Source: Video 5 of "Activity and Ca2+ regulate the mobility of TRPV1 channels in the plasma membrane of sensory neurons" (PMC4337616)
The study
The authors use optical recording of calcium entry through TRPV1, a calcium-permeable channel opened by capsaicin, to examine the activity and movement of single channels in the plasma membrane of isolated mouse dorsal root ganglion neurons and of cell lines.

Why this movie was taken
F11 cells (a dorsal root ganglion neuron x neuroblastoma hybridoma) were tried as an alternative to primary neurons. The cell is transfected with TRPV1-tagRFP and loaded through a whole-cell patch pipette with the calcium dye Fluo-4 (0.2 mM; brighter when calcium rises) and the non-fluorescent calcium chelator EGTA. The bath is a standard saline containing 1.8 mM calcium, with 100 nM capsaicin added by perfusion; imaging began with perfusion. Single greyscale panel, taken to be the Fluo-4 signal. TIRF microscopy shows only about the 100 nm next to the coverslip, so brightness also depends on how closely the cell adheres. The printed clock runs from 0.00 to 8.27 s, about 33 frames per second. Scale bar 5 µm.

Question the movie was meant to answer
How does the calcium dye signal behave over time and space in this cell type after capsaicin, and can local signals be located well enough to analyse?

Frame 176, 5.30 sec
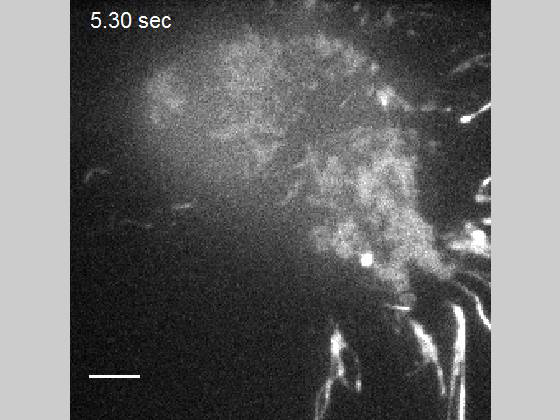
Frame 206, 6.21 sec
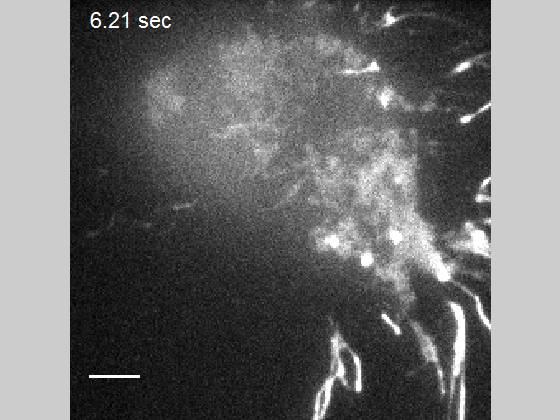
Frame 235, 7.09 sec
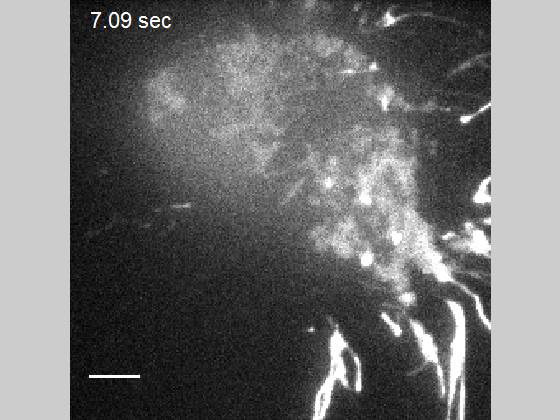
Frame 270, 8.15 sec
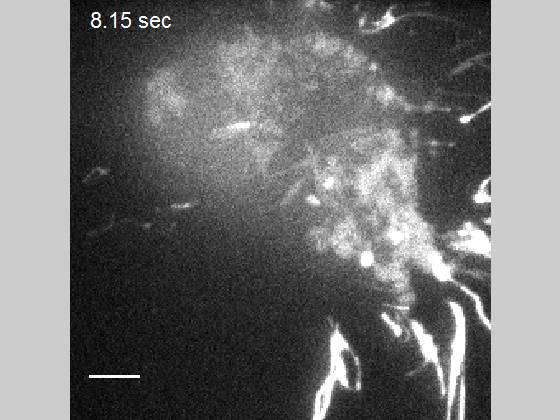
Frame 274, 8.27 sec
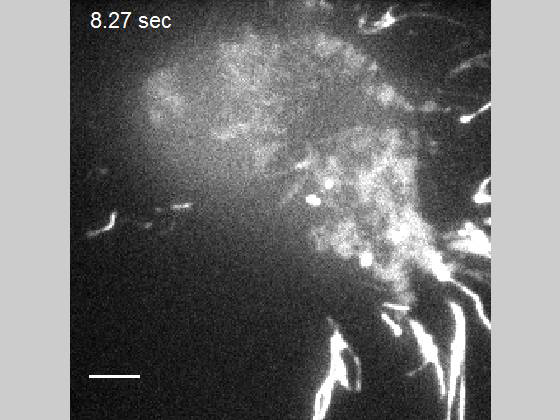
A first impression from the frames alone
Several separate processes switch from flickering to lasting calcium elevation within about 0.3 s, and stay on. Seen: the fork and its neighbour had only flashed and faded before (fork 0.6-1.0, 4.7, 5.2-5.3 s; neighbour 0.70 and 5.30 s). Between 6.12 and 6.36 s both fill, the lobe corner saturates, and the thin process becomes continuous with it. In the later sampled frames all stay bright to the end. The whole-cell Fluo-4 rise steepens over about the same interval. Independent TRPV1 openings predict scattered onsets and frequent closings, so a near-common onset that holds looks more like a switch. Inference: possible causes are local exhaustion of EGTA in thin tubes, voltage-gated calcium entry in processes that the patch pipette clamps poorly, store release, or a step in capsaicin delivery. This could be a regenerative process response distinct from the single-site flicker under the lobe.

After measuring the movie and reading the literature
Cell processes light up in turn, not together
In one capsaicin-treated, sensory-neuron-like cell, thin processes go from brief calcium flashes to mostly lasting brightness, but they do so over several seconds; only three or four neighbouring ones bunch near 6.1 s, and that bunching is not reliably tighter than chance.

The first reader saw several processes of one capsaicin-treated F11 cell pass from flashing to lasting brightness between 6.12 and 6.36 s and suspected a shared, perhaps regenerative, switch. Cause cannot be tested here: there is no blocker, current, voltage or unsaturated data. Timing can.

The change is real. Processes flash early, later fill, and most stay bright, without drift, repeated frames or background jump. The filling is staggered. The fork's leg crossed half height at frame 186 after a ramp, its side strand at 200, a short bar at 201 and 205, the lobe corner at 204, the thin process at 207, the upper neighbour at 208; its lower end followed at about 213-215. Other processes had filled at 44, 82 and 173.

An automatic search found 62 lasting steps; 5 lie in frames 203-211, and the densest window is no denser than chance (p=0.13-0.68; merged, 5 of 54, p=0.09-0.57). One measurement goes the other way: 6 of 13 hand-drawn lower-right regions cross within frames 200-208 (p=0.0006-0.017). Those regions were picked from the claim and several touch; merged it is 4 of 10 (p=0.03-0.18), and 3 of 9 (p=0.23-0.55) if bar and neighbour are one process. The unbiased test misses groups of five or fewer, so a small local bunch stays possible.

Nor is it a latch: the side strand switched off at frame 255, and dips show in two others despite clipping. The premise that independent TRPV1 openings close often is weak, since the paper's sparklets flicker and then hold for seconds.

The best reading (about 78%, inferred) is ordinary: growing TRPV1 influx fills small compartments one by one. The authors say this for neurons and extend the interference to F11 processes; a supplementary figure shows this cell's filled processes. None of four other movies shows step clustering beyond both nulls; another F11 cell has one process stepping alone.

A second contrary hint remains. Early flashes correlate weakly between process regions (r=0.12, p<0.001; 0.07, p=0.015 without one episode), but the strongest pair is adjacent. F11 cells have high-threshold calcium currents and were in HBSS, so voltage-gated entry is not excluded; in cultured DRG neurites a CaV2.2 blocker left capsaicin responses unchanged. No report of synchronous process switching was found, and this movie does not establish it.

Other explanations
1) Voltage-gated entry or a regenerative event in poorly clamped processes, about 12%. For: the local bunch above; flicker in 8 process regions before frame 198 correlates (mean r 0.12, p<0.001; without frames 46-60 r 0.07, p=0.015), also over all 19 regions (r 0.03, p=0.01); F-11 cells have high-threshold calcium currents; F11 movies used HBSS, although capsaicin perfusion is described in NMDG. Against: strongest pair (upper neighbour-bar, r=0.67) is about 3 um apart and may be one process; regions hand-picked; maximum co-activity p=0.59; in cultured DRG neurites a CaV2.2 blocker did not change capsaicin responses (p=0.90), though those are other cells and other channel types remain. 2) Store release, about 4%: thapsigargin was used for 'some experiments', not stated for this movie; not testable here. 3) A capsaicin delivery step, about 5%: could explain the steeper lobe rise after about frame 175; does not explain onsets at 44-135; not testable here. 4) Focus, adhesion or gain artefact, about 1%: no drift, flat background.

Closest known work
PMC4337616 (source, opened): same cell, same brightening of processes, explained by confined volume; what is left as new is only the per-process onset timing, which is a negative result for synchrony. PMC8425970 (passages opened): in cultured DRG neurons capsaicin raises calcium in soma and neurites and a CaV2.2 blocker does not change the neurite response, while CaV2.2 contributes in skin axons in vivo; differs in cell, 1 Hz imaging and no single-process onsets. PMC6825413 (passages opened): F-11 cells have high-threshold calcium currents and differentiated ones fire action potentials; no process imaging. PMC4360655 (abstract only): coupled CaV1.2 gating in clusters; different channel and scale. No paper on synchronous switching of separate processes by capsaicin was found.

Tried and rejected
Whole-field common onset: rejected with power check. Local bunch: significant with 6 of 13 hand regions, lost on merging touching regions (4 of 10, then 3 of 9), so neither proved nor excluded. Permanent latch: rejected for the side strand. Drift, repeated frames, background jump: rejected. Flicker synchrony: weak positive, kept as a lead. Wave: a front of about 7 um in about 5-7 frames is seen only inside the neighbour.

